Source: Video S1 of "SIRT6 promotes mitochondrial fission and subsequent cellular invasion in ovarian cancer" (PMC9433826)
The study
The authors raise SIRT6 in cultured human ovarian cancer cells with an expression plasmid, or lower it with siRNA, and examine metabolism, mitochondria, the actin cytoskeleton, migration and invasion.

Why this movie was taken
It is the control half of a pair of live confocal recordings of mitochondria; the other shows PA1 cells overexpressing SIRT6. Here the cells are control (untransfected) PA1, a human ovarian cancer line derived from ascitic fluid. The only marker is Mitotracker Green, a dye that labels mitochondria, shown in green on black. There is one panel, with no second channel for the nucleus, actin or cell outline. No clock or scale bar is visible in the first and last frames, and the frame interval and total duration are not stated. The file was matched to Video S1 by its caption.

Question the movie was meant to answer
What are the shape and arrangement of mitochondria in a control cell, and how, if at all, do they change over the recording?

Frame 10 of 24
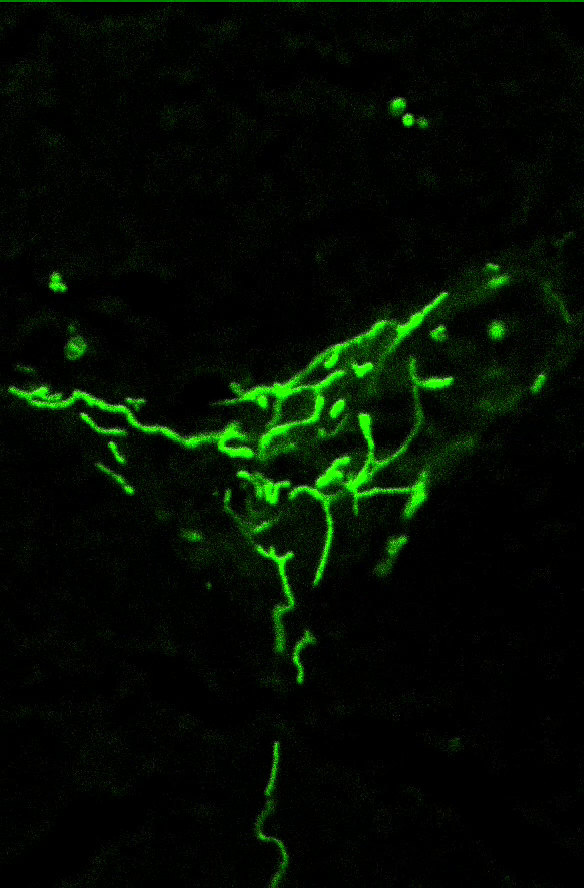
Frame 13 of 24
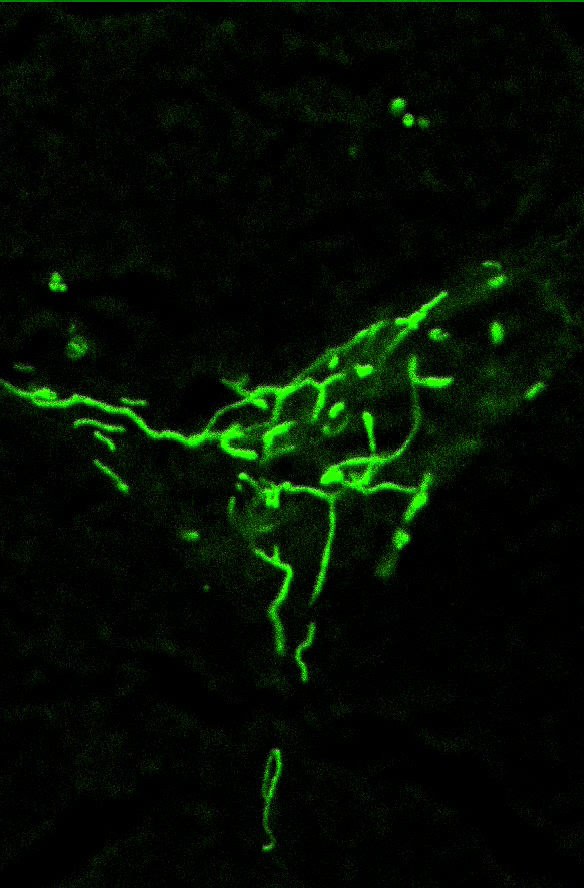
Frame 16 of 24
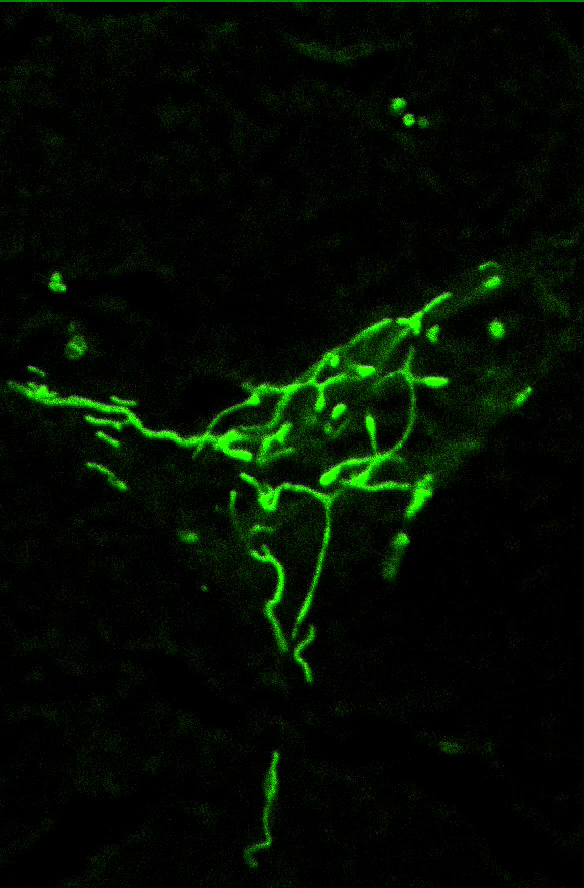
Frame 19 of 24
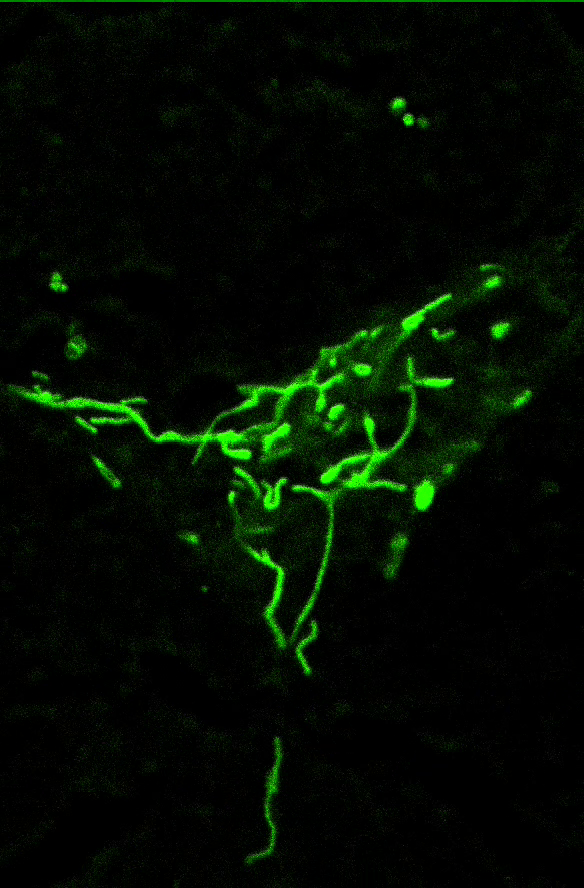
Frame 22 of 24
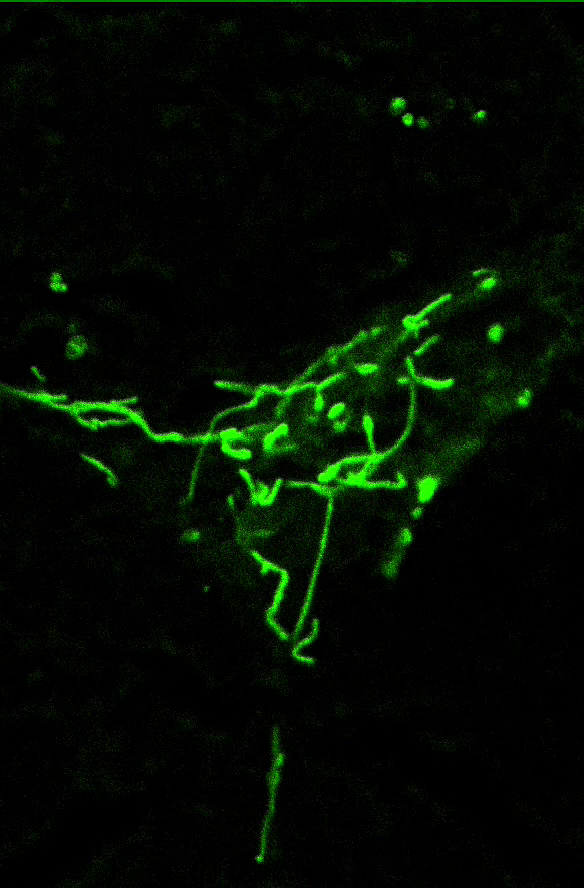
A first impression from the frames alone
A thin mitochondrial process grows past a neighbour and then turns sharply at its tip. Seen: the process emerges, swings to the long side tubule and seems to join it for a few frames. It then appears on the far side, lengthens over many frames, and in the last frames bends by roughly a right angle and extends along the new direction. It stays much thinner than its parent. Known: kinesin-driven tubulation draws thin tubules along microtubules in other cells. Inference: the sharp turn fits a pulling complex at the tip switching to a crossing microtubule, and the neighbour was either bypassed or only briefly tethered. Its apparent contact shows how a confocal plane can make a crossing look like fusion.

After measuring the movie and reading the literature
Thin mitochondrial thread crosses a neighbour, then bends
In one control ovarian cancer cell, a very thin mitochondrial thread grows out, crosses a thicker mitochondrion, shrinks, regrows and then bends near its tip, which is known mitochondrial behaviour whose driving force was not tested here.

What could not be tested comes first. The movie has one mitochondrial dye and one plane, and no frame interval is stated. It cannot show a microtubule, a motor, ER or shared matrix.

What is seen: in this one control PA1 cell, one thin process (1 of 1 followed) leaves the mesh at frame 10, is lost against the long side tubule for about four frames, and shows on its far side from frame 16. It grows from 51 to 157 px of traced length. Between frames 17 and 19 it shrinks by about 16-18 px and then regrows; an automatic tip finder agrees. In the last three frames it bends.

The right angle is overstated. Fits to the whole new leg give 55, 74 and 95 degrees, but close to the corner they give 54, 71 and 71. The new leg is curved. My first corner measure was partly set by a hand-placed point; measured without it, the corner holds within about 5 px.

An older tubule drifting into focus is unlikely. Both outer paths are near background until the tip arrives, then the same score rises sharply.

Whether it truly bypassed its neighbour is open. The crossing is brighter than the tubule on either side in 9 of 9 later frames and in 0 of 11 earlier ones, but pixels are clipped and a fused junction would brighten too. The side tubule also dims just left of the crossing, which speaks mildly against 'nothing happened'.

The cause is inferred from other work. Thin tubules extended and retracted along microtubules by KIF5B are known in Cos-7 and NRK cells (PMC7478960) and are few after nocodazole in COS-7 (PMC10998583). Growing microtubule ends can reorient mitochondria (PMC4538849), and mitochondria can ride on moving ER (PMC11318672). A switch to a crossing microtubule is one of several equal candidates for the bend.

Repeat: in the one other movie (1 of 1), a thin process extends, bends by 54 degrees in one frame and retracts. A second growing tubule in this movie, below the mesh, lengthens without a sharp turn. So of three growing tubules looked at, two bent; they were picked, not sampled. Nothing follows about SIRT6.

The paper calls control dynamics 'unchanged'. Fig. 4E faintly includes the thread in its last stills but does not mark it; Figs 5, 6 and S3A-D do not show it.

Verdict: a real event, a new example of known tubulation. The pulling reading rests on precedent; the track switch is untested.

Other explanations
1. An older tubule coming into focus: about 8%. Against: both paths are near background before the tip arrives, the growth is in order, and it retracts and regrows. No z-stack, so not excluded.
2. Fusion, or a brief tether, with the side tubule: about 25%, a question separate from what pulls. The brightness test cannot decide, because a fused cross would also be brighter and pixels are clipped. For: the tip is hidden there for about four frames, and the side tubule just left of the crossing dims from about 180-237 (f1-11) to 138-163 (f20-24), which might mean that it was altered. Against: the two parts look collinear, and the side tubule's ridge stays within about 3 px over most columns.
3. One bent microtubule, or a growing microtubule end, with no switch: about 35%, not separable. Reorientation of mitochondria by microtubule ends is published (PMC4538849).
4. Hitchhiking on ER: about 15%, published (PMC11318672), no ER label here.
5. Deflection by the cell edge: about 10%. The edge is too faint in the diffuse signal to decide.
6. Drift, repeated frames, scaling: rejected.
Items 3-5 concern the turn; item 1 the process itself.

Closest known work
PMC7478960 (passages opened), nearest: KIF5B-driven dynamic tubulation, thin tubules rapidly extended and retracted along microtubules and often fusing. Same: thin growth and retraction. Different: Cos-7 and NRK cells, labelled structures; the passages I read do not describe a turn.
PMC10998583 (passages opened): spontaneous thin tubulation in COS-7, with retrieval or fission, few events after nocodazole.
PMC4538849 (passages opened): mitochondria following growing microtubule ends in U2OS, with 'extension, deformation and reorientation'; nearest for the change of direction.
PMC11318672 (passages opened): mitochondria hitchhiking on ER tubules in U2OS, blocked by nocodazole.
PMC4565121 (abstract only): theory of networks shaped by microtubule crossings.
Wang 2015 Cell Res, the original tubulation paper, is cited in PMC7478960; not found by search, not opened.
Left as new: only one unlabelled example, in PA1, of a thread that crosses a neighbour and then bends.

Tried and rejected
Drift, repeats and bleaching: no artefact. Older tubule along either leg: no signal, while the same score rises when the process arrives. Corner steadiness of 1.5 px: withdrawn, because a hand-placed waypoint set it; replaced by line crossings, about 5 px. Crossing brightness as proof of overlap: withdrawn, because of clipping and because fusion predicts the same sign. Statement that the side tubule is unchanged: narrowed, since it dims left of the crossing. Two S2 automatic traces failed: a check had wrong end points, and the tip finder in a check locked on to another structure in several frames; only the 54 deg fit at frame 13 is kept. Speed and true diameter cannot be given.

